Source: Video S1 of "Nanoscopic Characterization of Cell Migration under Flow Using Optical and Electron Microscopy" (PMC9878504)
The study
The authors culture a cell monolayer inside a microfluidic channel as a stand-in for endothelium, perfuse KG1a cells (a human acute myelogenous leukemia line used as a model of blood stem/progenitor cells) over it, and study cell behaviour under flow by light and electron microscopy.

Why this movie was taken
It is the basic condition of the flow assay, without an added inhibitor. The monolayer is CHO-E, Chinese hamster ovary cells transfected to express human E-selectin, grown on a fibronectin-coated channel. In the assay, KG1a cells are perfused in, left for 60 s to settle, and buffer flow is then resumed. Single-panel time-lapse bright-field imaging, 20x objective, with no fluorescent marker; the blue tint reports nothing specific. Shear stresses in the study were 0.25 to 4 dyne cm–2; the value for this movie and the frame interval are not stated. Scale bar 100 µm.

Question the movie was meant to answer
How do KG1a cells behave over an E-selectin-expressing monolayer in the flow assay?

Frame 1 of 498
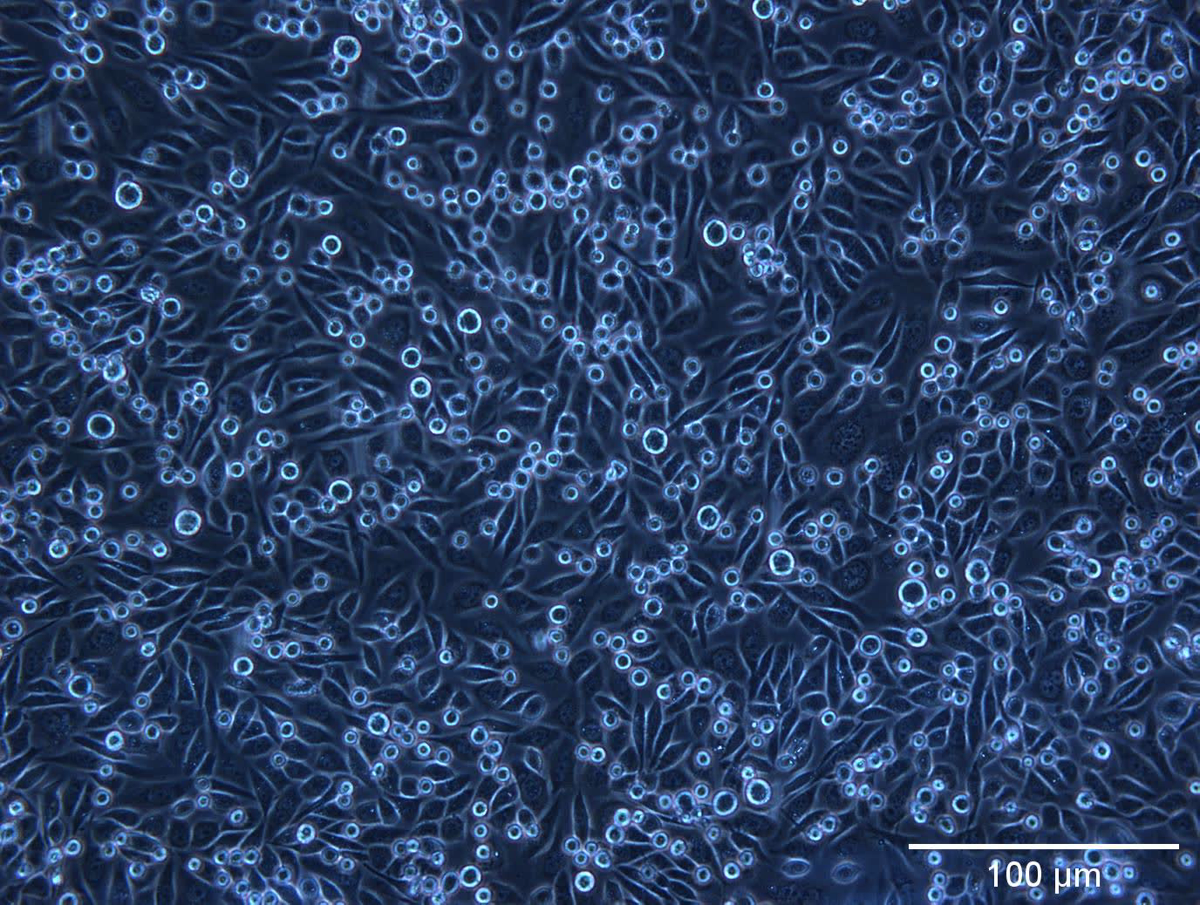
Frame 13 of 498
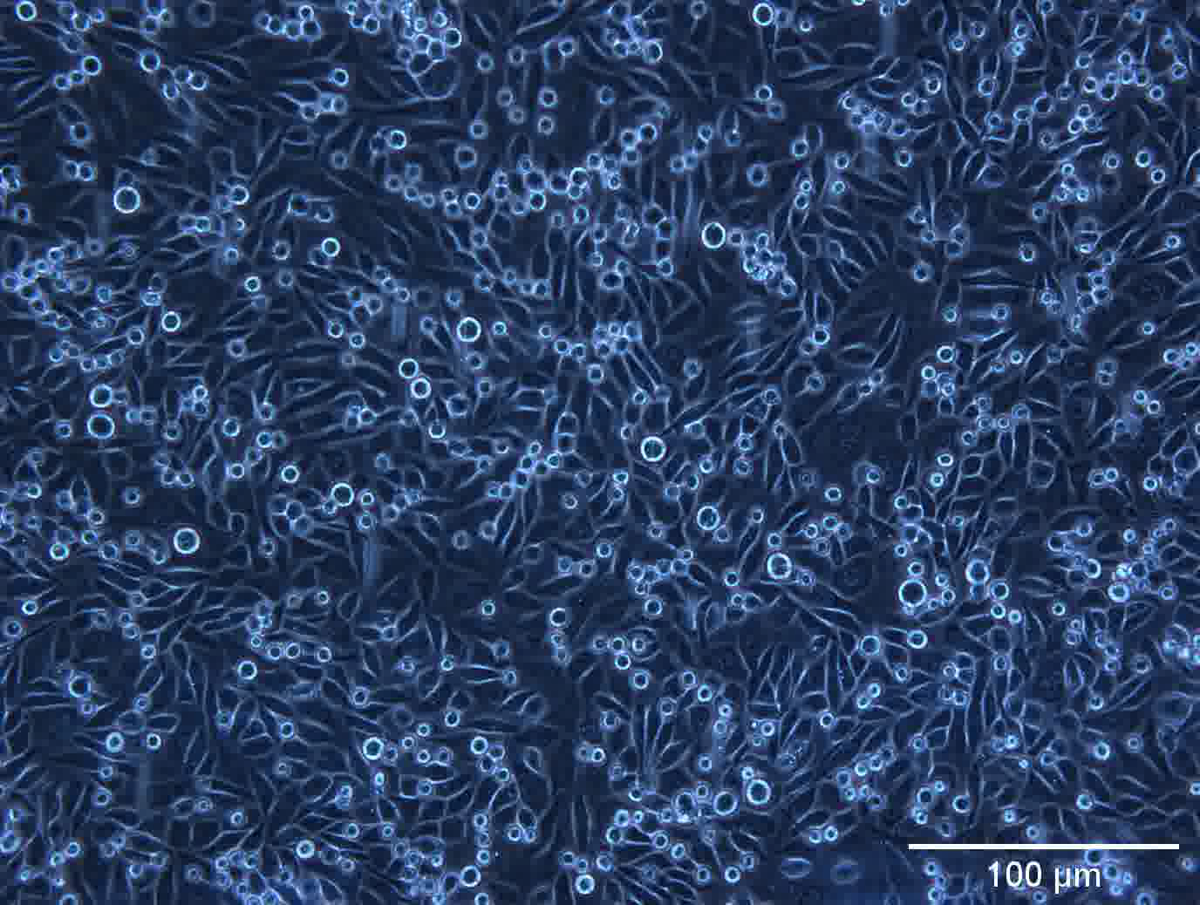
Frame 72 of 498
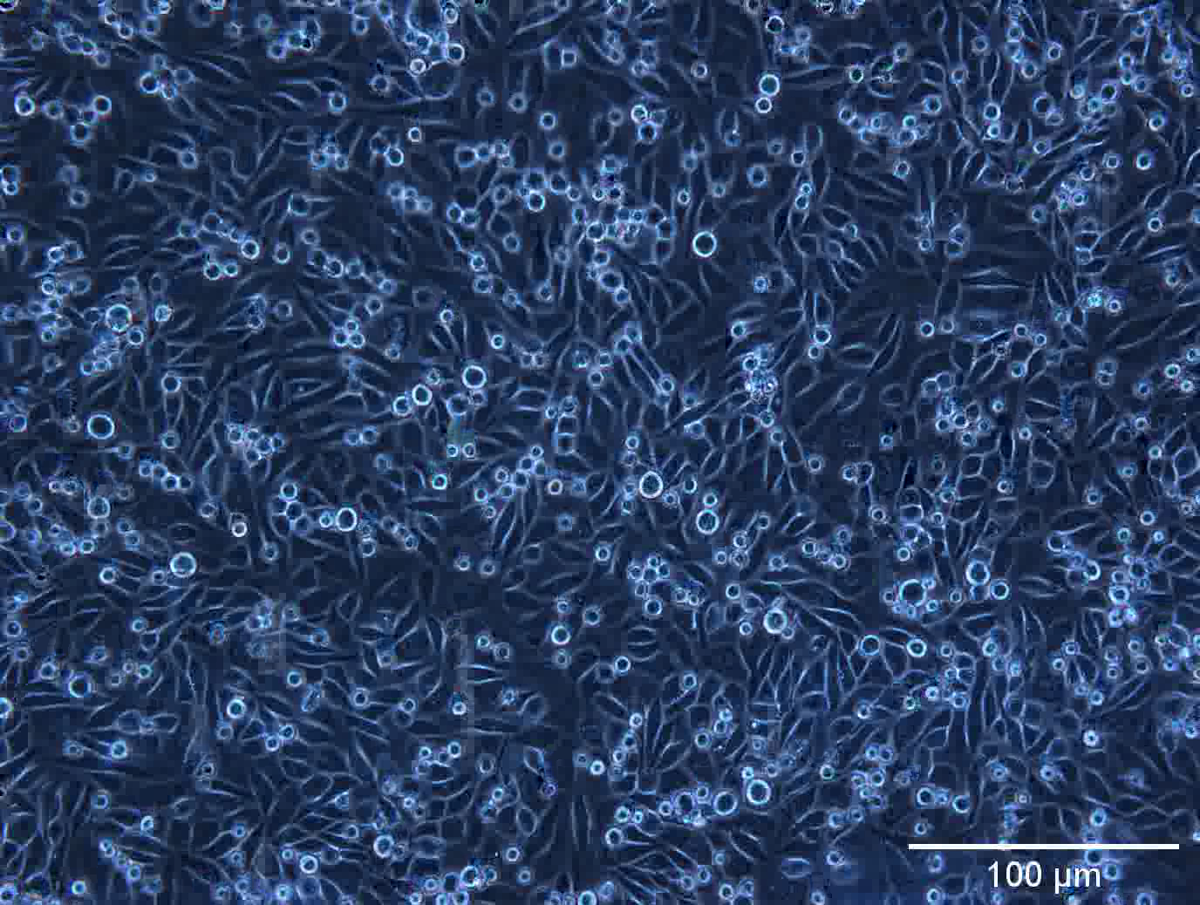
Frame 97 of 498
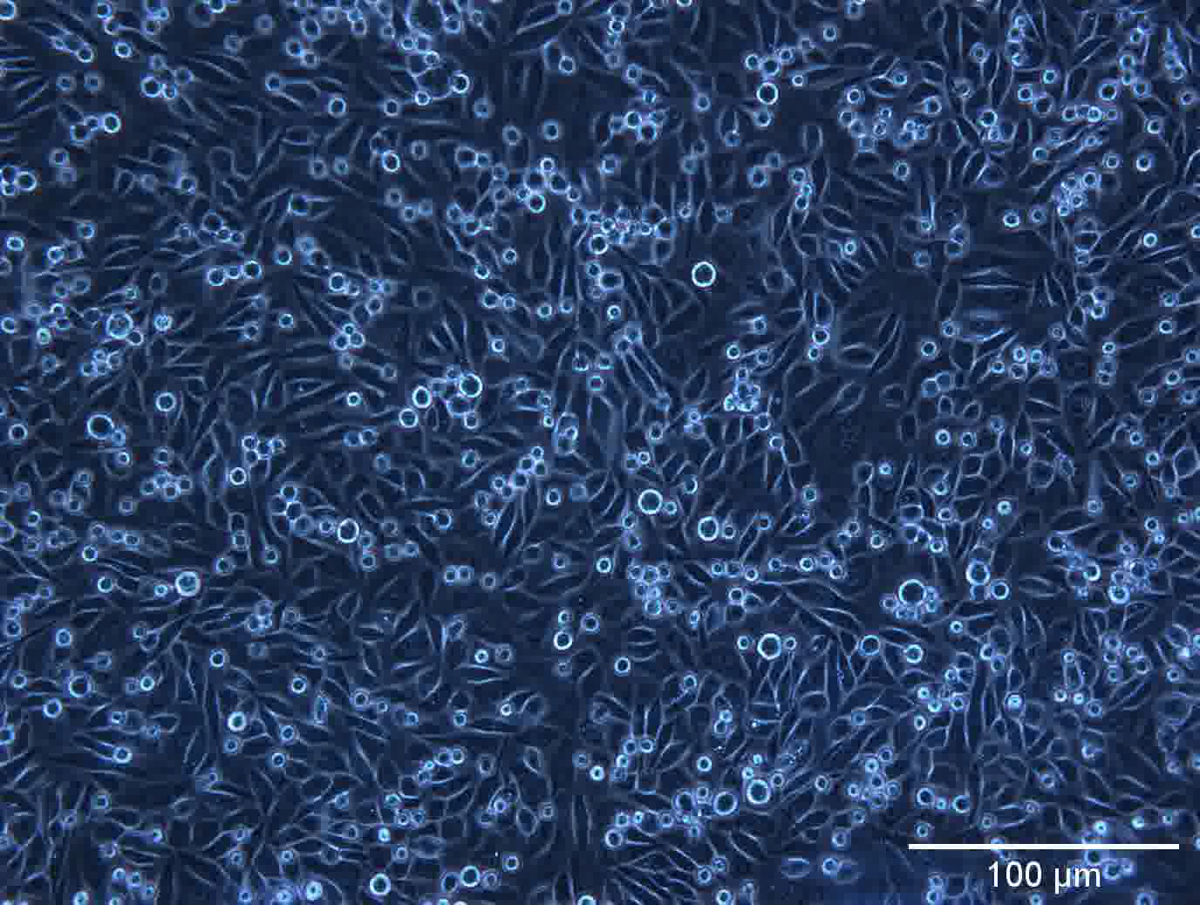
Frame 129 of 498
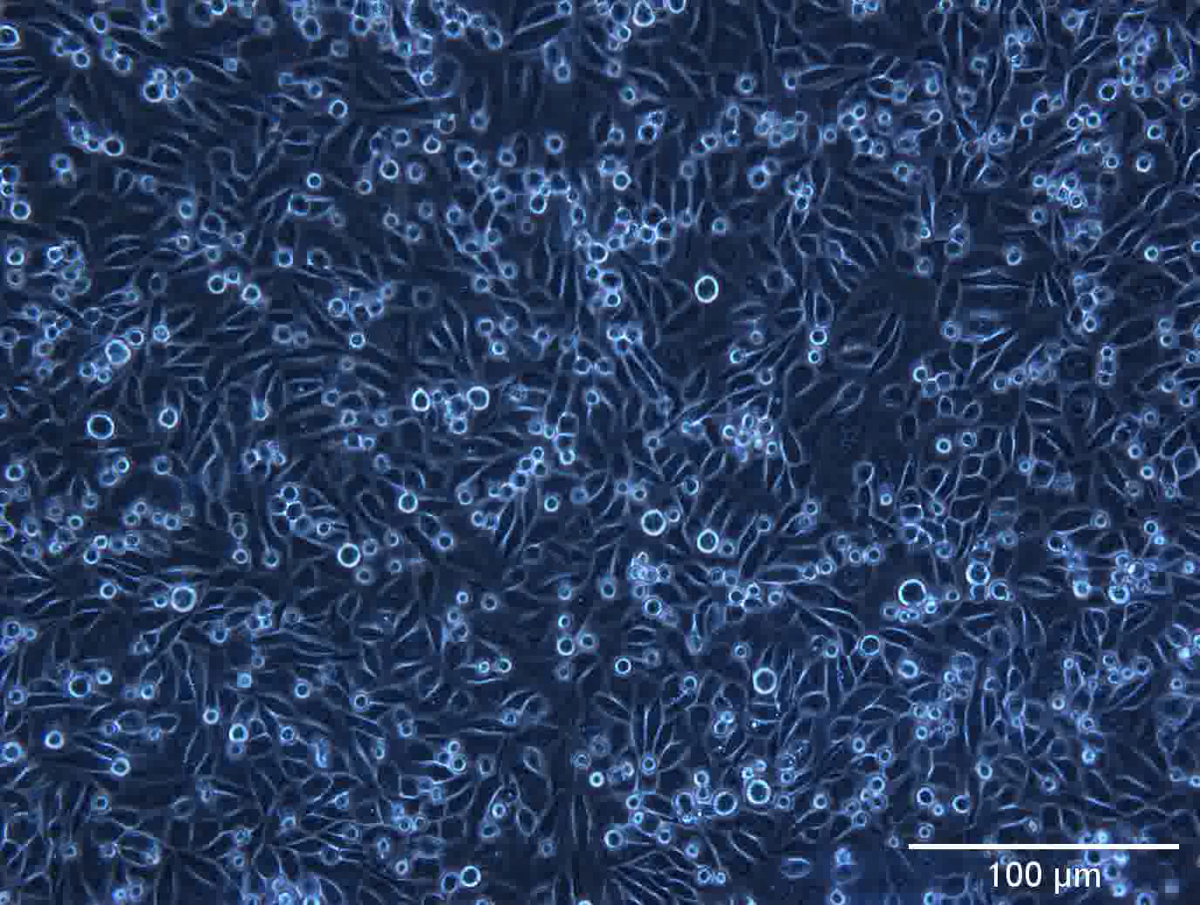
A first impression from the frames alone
A supposedly fixed large cell is a very slow, smooth creeper, often teardrop-shaped with its point upstream. Seen: comparing the contact sheets by eye, this cell keeps its lateral position but shifts steadily downstream by about 14 µm over the whole movie. About two thirds of that falls in the first half, with no visible step. That is roughly 0.03 µm per frame, about a quarter of the pace the notes give for moving cells (0.11 to 0.15). The CHO-E sheet beside it, the level bands in the kymograph and other fixed large cells do not shift, so stage drift is unlikely. From about frames 128 to 213 its outline looks pointed on the upstream side. This corrects the notes, which lump it with the immobile cells. Inference: it may be a third adhesion state, a KG1a cell rolling or dragging on so many bonds that single failures average out, perhaps with a trailing tether or uropod. It could instead be a CHO-E cell being slowly peeled or pulled. The gradual slowing could mean bonds accumulate, which the notes found no sign of in the population.

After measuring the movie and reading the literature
A teardrop cell creeps smoothly under flow
One round cell that looked stuck slides slowly and smoothly downstream while its upstream side is drawn to a point, and because a few cells in a control movie without the adhesion molecule E-selectin behave alike, the creep cannot be taken as a new form of selectin rolling.

The two tests that would settle the cause, a label for cell type and flow over the monolayer without KG1a, cannot be run on these files. What follows separates motion, which is seen, from mechanism, which is not.

The first reader was right about the motion. The cell treated as fixed travels 14.5 µm downstream over 498 frames, almost straight, slowing from 0.040 to 0.013 µm per frame, with no step and no change of identity. Stage drift is under 0.1 µm. Keyframes alone, which the codec cannot interpolate, show the same path with 0.11 µm scatter. The outline goes from round to a teardrop pointing upstream (1.06 to about 1.3) and back to 1.14.

It is uncommon but not alone. Under one criterion, 8 of 68 rings in this movie move smoothly, six by under 4 µm; only the target and one other (6.8 µm) go far. Pointedness is not specific: 3 of 19 static rings show it. Track speeds form a continuum. One or two outliers do not make a third adhesion state.

The CHO-K movie, without E-selectin and at the same captioned shear, contains five hand-seeded creepers. One slides 13.9 µm and sharpens from 1.04 to 1.25; another slides 3.5 µm and sharpens from 1.09 to 1.28; three move 1.6-3.0 µm without lasting sharpening. Four small round cells there stay put. So smooth, slowing, sharpening creep does not require E-selectin, and slowing alone is no evidence that selectin bonds accumulate. With EDTA, 1 of 17 rings creeps, by 1.7 µm and unpointed; EDTA also affects integrins.

Several measurements cut the other way. The far-moving CHO-K cell is over twice the target's radius and moved 0.9 diameters against 2.3. CHO-K creepers are fastest at the start; the target holds its speed, then re-rounds. Round cells in Fig S3 appear to stay near their places under flow. A long smooth creep by a cell of the target's size appears only on CHO-E. Ordinary slow E-selectin rolling is thus nearly as likely (43%) as a selectin-independent drag (50%).

The paper plots KG1a slowing below 0.1 µm/s and shows teardrop KG1a on recombinant E-selectin, but round ones on CHO-E. It does not mention the creepers. Peeling of sheared cells is a known kind of behaviour. What is left is a modest caution: in unlabelled rolling assays a few smooth creepers may be neither stuck cells nor selectin rollers.

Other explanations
1. Slow end of ordinary E-selectin rolling on many bonds or tethers (about 43%). For: continuous speeds; Fig 3b shows single KG1a slowing from about 1 to below 0.1 µm/s; Fig 5c,d shows teardrop KG1a on recombinant E-selectin; far, smooth creep by a cell of this size is seen only with active E-selectin (target and one 6.8 µm cell among 68; in EDTA at most 1.7 µm among 17). EDTA also disables integrins, so it does not separate bond types. Against: unusually smooth; KG1a on CHO-E round in SEM; similar smooth sharpening creep in 2 CHO-K cells.
2. A distinct third E-selectin adhesion state (about 5%). For: target is an outlier. Against: at most 2 of 68 cells, no speed gap, CHO-K counterparts.
3. Drift, codec interpolation or identity switch (under 2%). Against: checks.
4. Slowing as selectin bonds accumulating: not specific, since CHO-K creepers slow too; untested for the target.

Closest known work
Nearest opened: PMC9878504 (source): decelerating slow KG1a rolling and elongated tethered KG1a on recombinant E-selectin. Differs: round bodies on CHO-E, no creep described in the CHO-K control. Left as new: per-cell trajectories showing smooth, sharpening creep, including 2 CHO-K cells.
PMC8280113 (opened, passages): slow, stable KG1a rolling through tethers and slings on recombinant E-selectin; no creeping teardrop cell in the passages read.
PMC6857480 (opened, passages): review; peel-off versus lift-off of sheared cells and liquid-drop behaviour at long times, the general kind; no such trajectory in the passages read.
PMC4928115 (abstract only): tether breaks give forward microjumps; none seen here at this resolution.
PMC10165398 (abstract only): partial adhesion loss rounds cells, with retraction fibres.

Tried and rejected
Drift, codec interpolation and identity switching tested and rejected. Search for a separate speed class: none. Pointedness as a marker of creep: not specific, 3 of 19 static main-movie rings also exceed it. The earlier claim that the target is the only such cell was weakened by a second smooth 6.8 µm mover. First EDTA close-ups used wrong coordinates, repeated in a check. Checks failed and a check printed nothing. The uniform detector (radius up to 10.5 px) misses the largest CHO-K creeper, which rests on hand-seeded tracking. A literature search for creep of sheared cells returned mostly soil mechanics.

